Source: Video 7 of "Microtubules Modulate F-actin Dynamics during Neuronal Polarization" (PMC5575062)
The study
The authors use live imaging of cultured rodent neurons in early development to ask whether and how the microtubule network and filamentous actin (F-actin) influence each other, especially in growth cones at the neurite tips, before and during axon formation.

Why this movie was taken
It is one of the drug tests. A single stage 2 rat hippocampal neuron (several neurites, no axon yet), transfected before plating, expresses Lifeact-GFP (green, labels F-actin) and EB3-mCherry (red, labels growing microtubule plus-ends). The same cell is filmed before and after taxol, a microtubule-stabilising drug (10 nM by the methods). Single panel, two colours merged, epifluorescence with a 60x objective. Three recordings of 5 min each, one image every 2 s, are apparently joined one after another (453 frames, so about 151 each): before taxol (labelled in the first frame), 2.5 h after and 4 h after. Jumps between segments are therefore gaps of hours. No clock; scale not given.

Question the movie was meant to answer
Does stabilising microtubules with taxol change F-actin movement in the growth cones, and if so how?

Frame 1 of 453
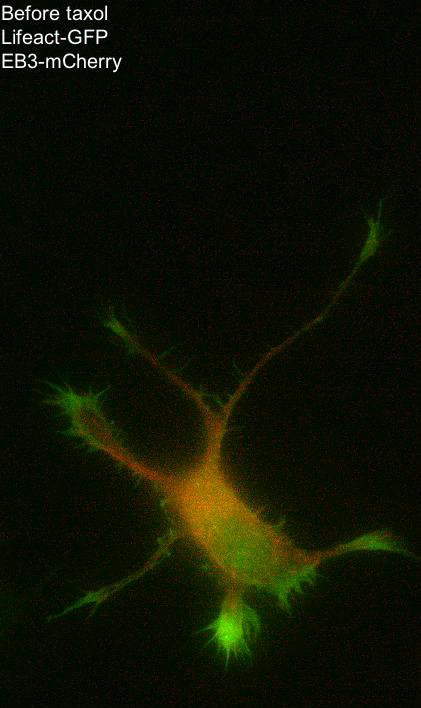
This stage 2 hippocampal neuron has not yet chosen an axon: its soma carries several neurites, two of which share a common stalk, and although one is longer than the rest, the background places the cell before axon formation. The two cytoskeletons already occupy different territories. EB3 is strongest in the soma and neurite shafts, where microtubules run, while Lifeact is concentrated at the tips, where F-actin builds spiky filopodia and probably the veil-like lamellipodia between them. A rounded, EB3-poor patch in the soma is probably the nucleus.

The growth cones differ: the short neurite ends in the most F-actin-rich, fan-shaped cone, the thick neurite has a broad, spiky one, and the longest has only a small, narrow tip. Small filopodia also sprout along the shafts and from the soma edge, so protrusive actin is not confined to the tips.

In growth cones generally, actin assembles at the leading edge and flows rearward, and this flow hinders microtubules from advancing, while microtubules may in turn influence actin. Taxol will stabilise the microtubules, testing that reverse influence. This is the untreated baseline; a single frame cannot show actin movement, and individual EB3 comets are not clearly resolved.

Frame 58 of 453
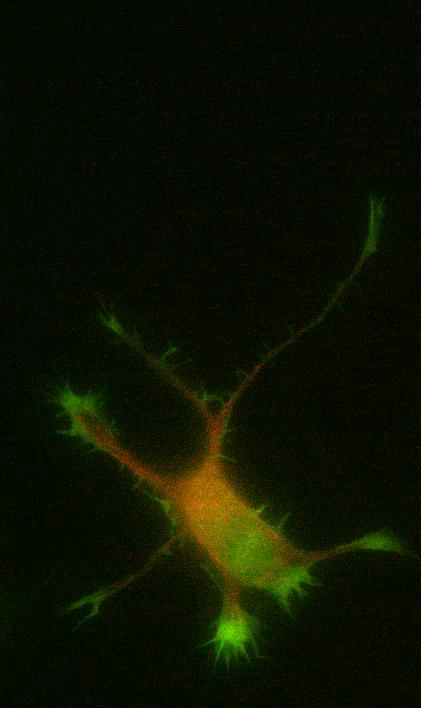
Over these roughly two minutes before taxol, the neuron keeps rebuilding its F-actin edges while its neurite layout barely changes. The short neurite's cone shows this best: a curved Lifeact-rich veil on one side withdraws within the first 40 s, a veil spreads there again around one minute, and by now mainly filopodia radiate from a still-bright core. The thin neurite's short side prong has lengthened into a clear fork, the longest neurite's tip has narrowed, and a small spiky Lifeact cluster has formed along its sister's shaft.

Such speed fits local actin assembly, competing with disassembly and rearward flow. Meanwhile microtubules are growing toward the tips: faint EB3 comets run outward along the stalk and neurite shafts, taking about two minutes from the fork to the longest neurite's cone. The shafts therefore hold actively polymerising, largely plus-end-out microtubules, although their overall EB3 distribution hardly changes. Every cone is active and none clearly dominates, as expected before axon choice. This is the baseline for judging taxol.

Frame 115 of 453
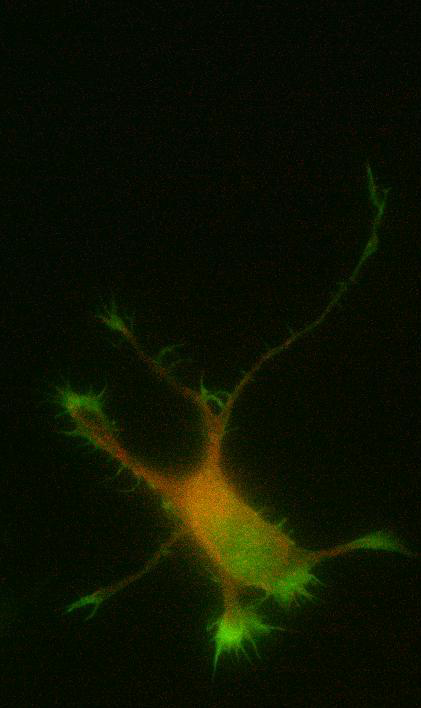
Still untreated, the neuron spends these nearly two minutes reshaping its growth cones, with each tip following its own timing. The short neurite's cone keeps a Lifeact-dense core while its periphery changes from radiating filopodia to a fuller margin, then, in the last 40 s or so, spreads sideways toward the neighbouring soma edge and puts out a long distal filopodium. That soma edge is itself gaining F-actin: its spiky patch becomes denser in the second half of the interval. The thin neurite's fork shrinks to nearly a single point within about 40 s and opens again by the end, so such a fork need not become a lasting branch. The longest neurite's tip narrows, then quickly sends a slender F-actin process forward in the last 20 s.

Curved filopodia arch where the two upper neurites diverge, suggesting local actin assembly away from the tips too. Independent timing suggests local control, probably through actin regulators at each membrane edge. EB3 comets keep running outward along the shafts, so growing microtubules supply all neurites while each tip still behaves differently.

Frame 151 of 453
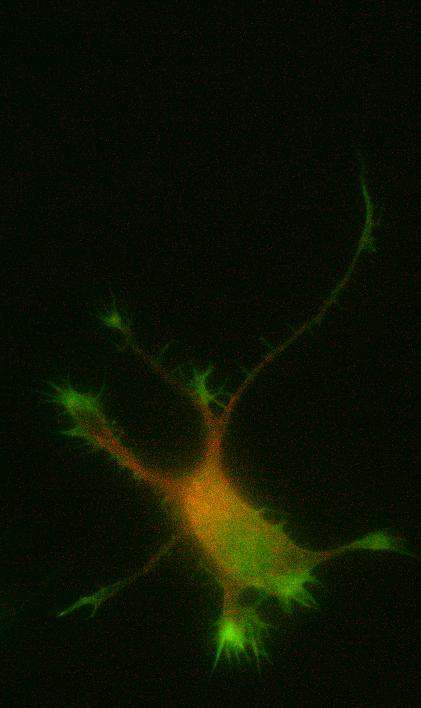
In the last 72 s or so of what should be the untreated recording, the neuron keeps redirecting its F-actin protrusions without changing its overall form. The short neurite's cone first holds a sideways lobe toward the soma edge; over about 20-40 s this lobe swings and reorganises into a fan of filopodia pointing outward, while the Lifeact-dense core stays put. Pivoting of filopodia at their bases, together with local assembly and retraction, could do this. A fine strand links this neurite to the soma edge, whose spiky patch stays denser than at the start of filming.

Where the two upper neurites diverge, a spike among the curved filopodia gives way to a compact, spiky F-actin cluster at the base of the shorter one. The cluster resembles a miniature growth cone, possibly an early actin wave, but no outward travel is visible yet. The longest neurite's tip loses its small fork and becomes a single slender process.

Through this baseline, fine Lifeact features in the cones drift from the edge back toward the core, as expected for rearward F-actin flow, while EB3 comets run outward in the shafts.

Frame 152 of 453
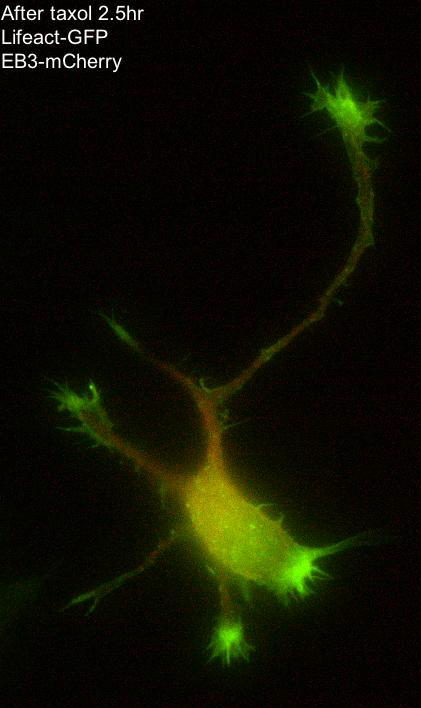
After 2.5 h in taxol the neuron has kept its layout but redistributed its F-actin among its tips. The longest neurite has lengthened by about a quarter from fork to tip, and its slender, faint tip is now a broad, Lifeact-rich cone bristling with filopodia. The spiky patch on the soma edge near the side neurite, already building before taxol, is much denser, while that neurite has lost its distinct cone and become a faint strand. The short neurite's cone is more compact, the thick neurite carries a hooked filopodium with a bright tip, and the spiky cluster at the upper fork is mostly gone.

Stabilised microtubules may support advance of the longest neurite; in other cultures, low-dose paclitaxel induces axon specification and enhances axon growth in hippocampal neurons [PMC10913830]. Yet hours of normal development, or an actin wave reaching the tip unseen, could also enlarge this cone. Lifeact has risen relative to EB3 in the soma, perhaps through continued expression or altered exposure, so brightness alone does not prove more F-actin. Whether actin movement has changed must come from the following frames.

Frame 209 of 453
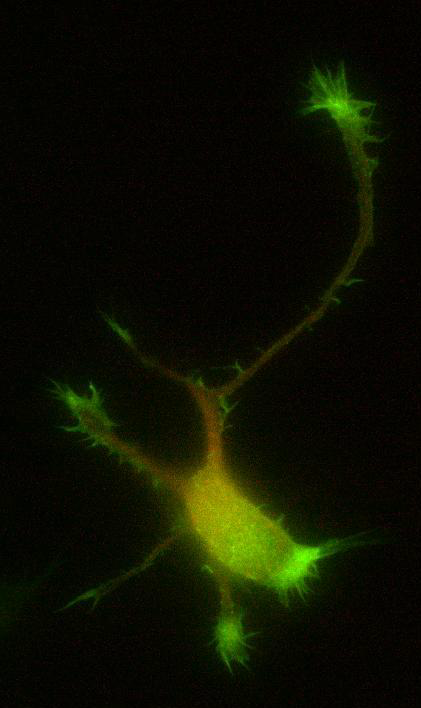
Two and a half hours into taxol, the neuron still remodels its F-actin within tens of seconds, so stabilising microtubules has not frozen protrusion. Over nearly two minutes, the longest neurite's cone narrows its widely radiating filopodia to a denser, mostly forward-pointing group and then fans out again, yet its shaft barely advances. The short neurite's compact cone stretches outward and extends a distal filopodium. The Lifeact-dense soma patch spreads in the last 40 s or so into a broader band along the cell edge, probably through assembly and rearrangement of its network. Small filopodia come and go along the longest shaft and around the fork, including a spiky cluster on the shared stalk.

The microtubules have changed more than the actin: outward EB3 comets, clear in the shafts before taxol, are now weak and sparse although the shafts have not lost EB3 signal. Taxol suppressing plus-end growth is the likely cause, though only this one cell shows it. Rearward drift of F-actin in the cones continues, and in the longest neurite's cone it looks faster than before, although that cone has also changed shape.

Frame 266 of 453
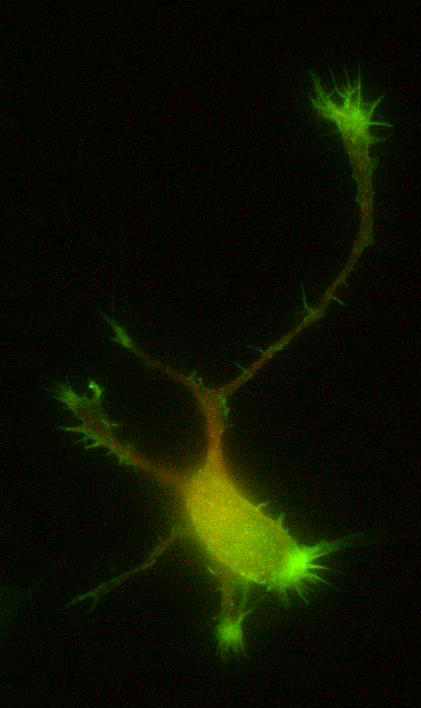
Still 2.5 h into taxol, the neuron keeps turning over filopodial F-actin while its neurites stay in place. The longest neurite's cone first spreads Lifeact-rich filopodia to one side, draws them in within about 40 s, then fans them out again and ends with fewer, well-separated spikes. Its dense core moves slightly back rather than forward, so protrusion here is not becoming outgrowth; assembly is probably offset by retraction and rearward flow.

The short neurite's cone loses its long distal filopodia and sends a thin, kinked process to the soma patch, apparently bridging the two for half a minute or so before fading; a similar strand appeared there before taxol. The soma patch alternates between broad and compact before gathering into a dense focus with radiating filopodia. On the thick neurite, the hooked filopodium with a bright tip, present since this recording began, persists throughout while nearby filopodia turn over, so it is an unusually stable F-actin structure, perhaps held bent by adhesion or actin-myosin pulling.

Outward EB3 comets remain scarce, so lively actin turnover goes on without brisk microtubule plus-end growth in the shafts.

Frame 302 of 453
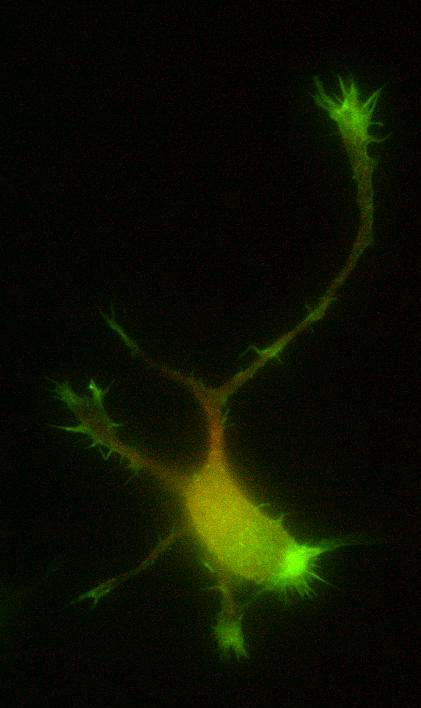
In these last 72 s or so of the 2.5 h taxol recording, the neuron keeps rearranging F-actin locally without extending any neurite appreciably. The clearest change lies along the longest neurite's shaft. An upright filopodium curls and collapses within about 20 s, and from its base a faint Lifeact band spreads along the shaft toward the soma for about 40 s. It meets a smaller filopodium nearer the fork, where Lifeact builds into a dense stretch with a side filopodium. This F-actin thus moves inward, opposite to the outward actin waves described in other neurons; collapsing filopodial actin feeding a retrograde flow, or assembly spreading inward, could explain it.

The longest neurite's cone keeps its fan in place while its core becomes less dense. The short neurite's compact cone broadens into a ragged, spiky margin with a fine strand toward the soma, and the thick neurite's hooked filopodium opens into a small spray around its bright tip. The soma patch, by contrast, stays a dense focus.

Taxol therefore still permits actin turnover along shafts as well as at tips.

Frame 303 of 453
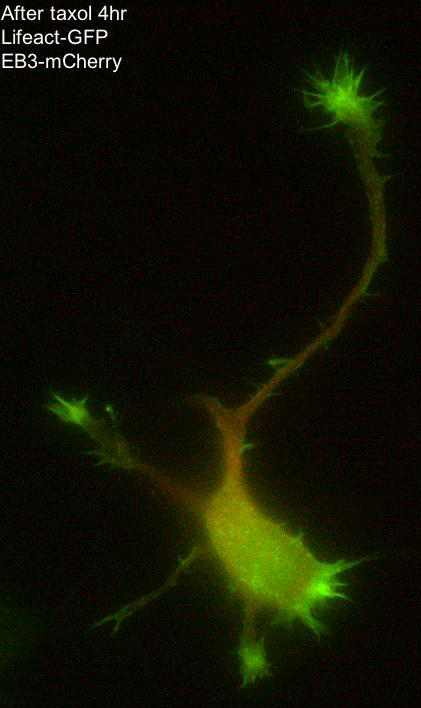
By 4 h in taxol, the neuron has become more uneven: the longest neurite has grown modestly during the roughly 1.5 h gap, while its sister on the shared stalk has shrunk to a short, EB3-containing stub almost without Lifeact. The longest neurite now ends in a rounder cone with filopodia radiating around a Lifeact-dense core, and the Lifeact-rich stretches on its shaft are mostly gone. The thick neurite's broad cone has narrowed, concentrating its F-actin in a small distal fan.

The soma's dense actin focus has partly dispersed into two spiky groups along the edge, while the side process keeps its length with a fainter tip. Winner-and-loser growth resembles early polarisation, and stabilised microtubules could favour the longest neurite. However, the sister's loss shows that taxol at this dose does not preserve every neurite. Normal competition could do the same, and this unfilmed interval reveals neither the route nor the speed of actin movement.

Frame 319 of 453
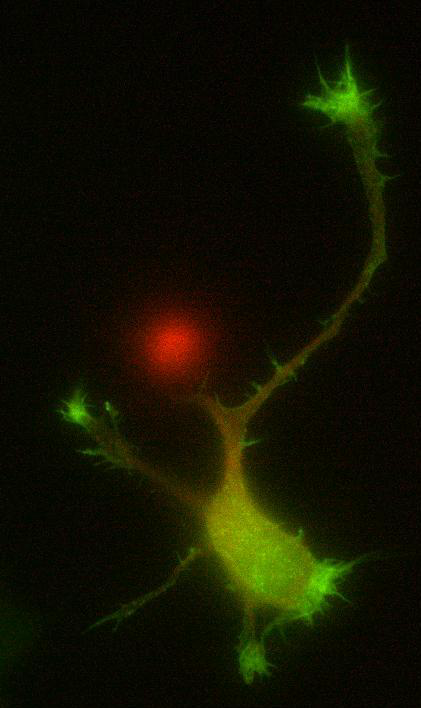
Four hours into taxol, the neuron still remodels F-actin within about 30 s, so prolonged microtubule stabilisation has not frozen its edges. The longest neurite's cone exchanges its evenly radiating filopodia for fewer, uneven ones, including a long forward spike and a flatter sideways lobe, while its shaft stays put. The thick neurite's small fan turns from pointing outward to sideways and draws back slightly around a compact core, probably as filopodia pivot and retract faster than they assemble.

Along the longest shaft near the fork, a filopodium lying almost flat gives way to upright spikes around a Lifeact-rich spot. Of the soma's two spiky groups, the one near the side neurite stays dense while the other flattens, and an arched F-actin strand comes to link that flattened edge to the short neurite. Even the EB3-containing sister stub puts out a faint filopodium by the end, so it keeps some protrusive actin.

The strong signal that appears near this stub within about 10 s is probably material sinking toward the focal plane, not EB3 recruitment.

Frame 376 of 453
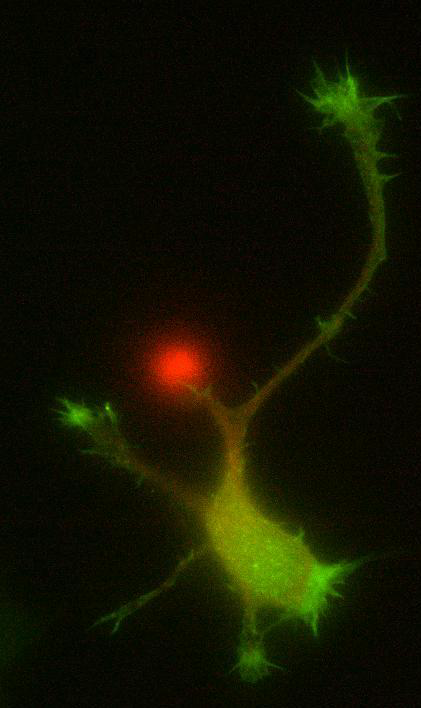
At 4 h in taxol the neuron still remodels F-actin vigorously while its main neurites hold their length, so actin turnover remains uncoupled from outgrowth. On the longest neurite, the spiky Lifeact cluster near the fork fades in place during the first minute, while a separate filopodium-bearing site farther out persists and thickens into a dense patch by the end. Between them the shaft shows no moving patch, so F-actin is lost at one spot and assembled at another rather than carried outward as a wave.

The longest neurite's cone replaces its forward spike with a broad fan and, late on, a sideways filopodium. On the shared stalk, a filopodium curls and disappears within about a minute, probably through loss of tension and disassembly. The short neurite's compact cone opens into radiating filopodia.

The sister stub is not inert: a thin filopodium reaches toward the strongly fluorescent object, which then shifts abruptly toward the stub and stays beside it, and a Lifeact strand with small filopodia extends up to it. The stub may have captured the object, or it may simply have settled there. Outward EB3 comets remain weak in the neurite shafts.

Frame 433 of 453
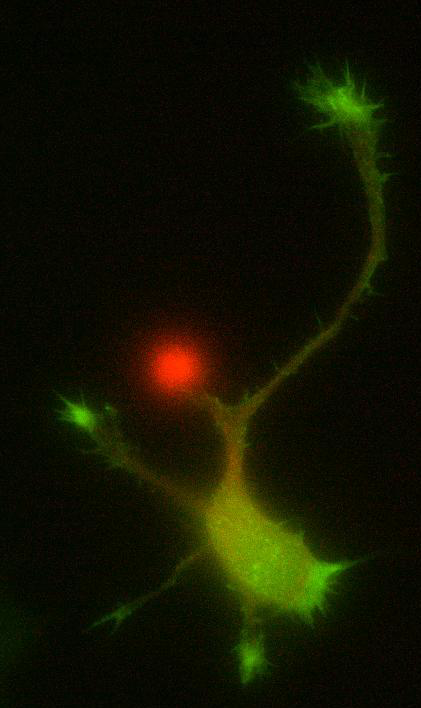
Four minutes or so into the 4 h recording, the neuron still rebuilds its F-actin without extending its main neurites. The spiky Lifeact patch on the longest shaft stays at one place for over a minute, then in the last half minute loses its density as a faint Lifeact band spreads from it toward the fork, leaving thin spikes. Its actin therefore disperses inward, not toward the tip. On the forked thin neurite, by contrast, a Lifeact-rich stretch about halfway out fades as enrichment builds nearer the tip. This is the better candidate for an outward wave, although successive local assembly remains possible.

The longest neurite's fan leans and spreads again, then gathers around a denser core. The short neurite's cone replaces radiating filopodia with a compact, pointed form. Fine F-actin strands between this neurite and the soma patch re-form and largely vanish, while the patch spreads along the cell edge before drawing in, probably through disassembly and actomyosin contraction.

Outward EB3 comets remain weaker than before taxol, yet F-actin in the longest neurite's cone still drifts rearward briskly, so this flow does not depend on vigorous microtubule growth in the shafts.

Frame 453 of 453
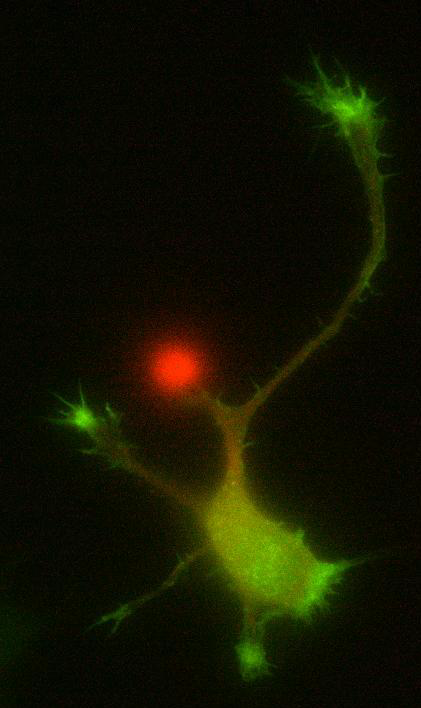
In these last 40 s of the 4 h taxol recording, the neuron still rebuilds its F-actin protrusions while its neurites hold their length. The longest neurite's cone sends longer filopodia forward and sideways from a Lifeact-dense core that does not advance, while a filopodium at its rear flank curls, shortens and fades. Assembly at the edge is offset by retraction and rearward flow.

The short neurite's pointed cone rounds up, and fine F-actin strands again link its shaft to the soma edge. The thin neurite's dense patch opens into a small fork without extending the tip. In other work, an actin wave reaching a tip transiently enlarges the cone without net elongation [PMC5741660], so this fits a wave's arrival but does not prove one.

Overall, after 4 h in taxol outward EB3 comets are weak and somewhat slower, whereas F-actin turnover and rearward flow persist. Compared with the untreated recording, the flow is about twice as fast in the longest neurite's cone, slightly faster in the thick neurite's and unchanged at the soma edge. Without an untreated time control, taxol's part in this cannot be separated from normal maturation of the longest neurite.

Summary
This stage 2 neuron concentrates F-actin in its growth cones and along parts of the soma edge, while EB3 fills the soma and shafts, where microtubules run. Before taxol (0-5 min), EB3 comets run outward along the stalk and neurite shafts, so microtubules are growing toward the tips. Filopodia and veils reshape within tens of seconds, each cone on its own timing, and fine F-actin features drift rearward from the edges.

By 2.5 h in taxol, outward comets are weak and sparse. The longest neurite is about a quarter longer and has exchanged its slender tip for a broad, Lifeact-rich cone, while the side neurite near the soma's actin patch is a faint strand. Filopodia keep turning over without appreciable outgrowth.

By 4 h, the longest neurite is modestly longer still, and its sister has shrunk to a stub that still sends out filopodia. F-actin patches form and disperse along the shafts. Actin thus remodels over seconds, while neurite lengths diverge mainly during the unfilmed hours.

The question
The movie answers this in part. Taxol's expected action is visible: outward EB3 comets, clear in the baseline, largely fade after treatment, although the shafts have not lost EB3 signal. F-actin movement nevertheless continues. In the longest neurite's cone, rearward flow is about twice as fast at 2.5 h and 4 h as before, and the cone holds about three times as much Lifeact relative to the soma. The thick neurite's flow is slightly faster; at the soma edge it is unchanged; in the short neurite it rises at 2.5 h and is back near or below baseline at 4 h, while its Lifeact falls by more than half.

So stabilised microtubules go with more F-actin and faster flow in the leading cone, not in every cone. The longest tip was small and slender before taxol, so its speeds are compared across different cone shapes, and sweeping filopodia add to the estimate. A single cell without an untreated time control cannot separate taxol from normal maturation.

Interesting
1. The longest neurite lengthens and its cone gains F-actin (151 versus 266 and 319), while its sister shrinks. Branches of one stalk may compete for microtubules or transported material. The divergence is clear; the cause is uncertain. Filming vehicle-treated cells continuously and labelling stable microtubules and kinesin cargo would test this.

2. The soma-edge F-actin patch near the side neurite already densifies before taxol (91-151), and is a dense focus when that neurite has lost its cone (152-302). The build-up therefore did not need taxol to start. The neurite's actin may have withdrawn into the soma, or the edge may have assembled new actin. I am moderately sure the two changes are linked in place, but not in cause. Photoconvertible actin filmed across the gap would distinguish these.

3. F-actin released from shaft filopodia or patches spreads toward the soma on the longest neurite (270-295 and 418-430), whereas on the forked thin neurite enrichment appears successively farther out (about 333-453). Inward spread suggests retrograde flow along the shaft; the outward series may be an actin wave or successive local assembly. The inward direction is clear, the wave moderately likely. Photobleaching, myosin inhibition and Arp2/3 inhibition could test these mechanisms.

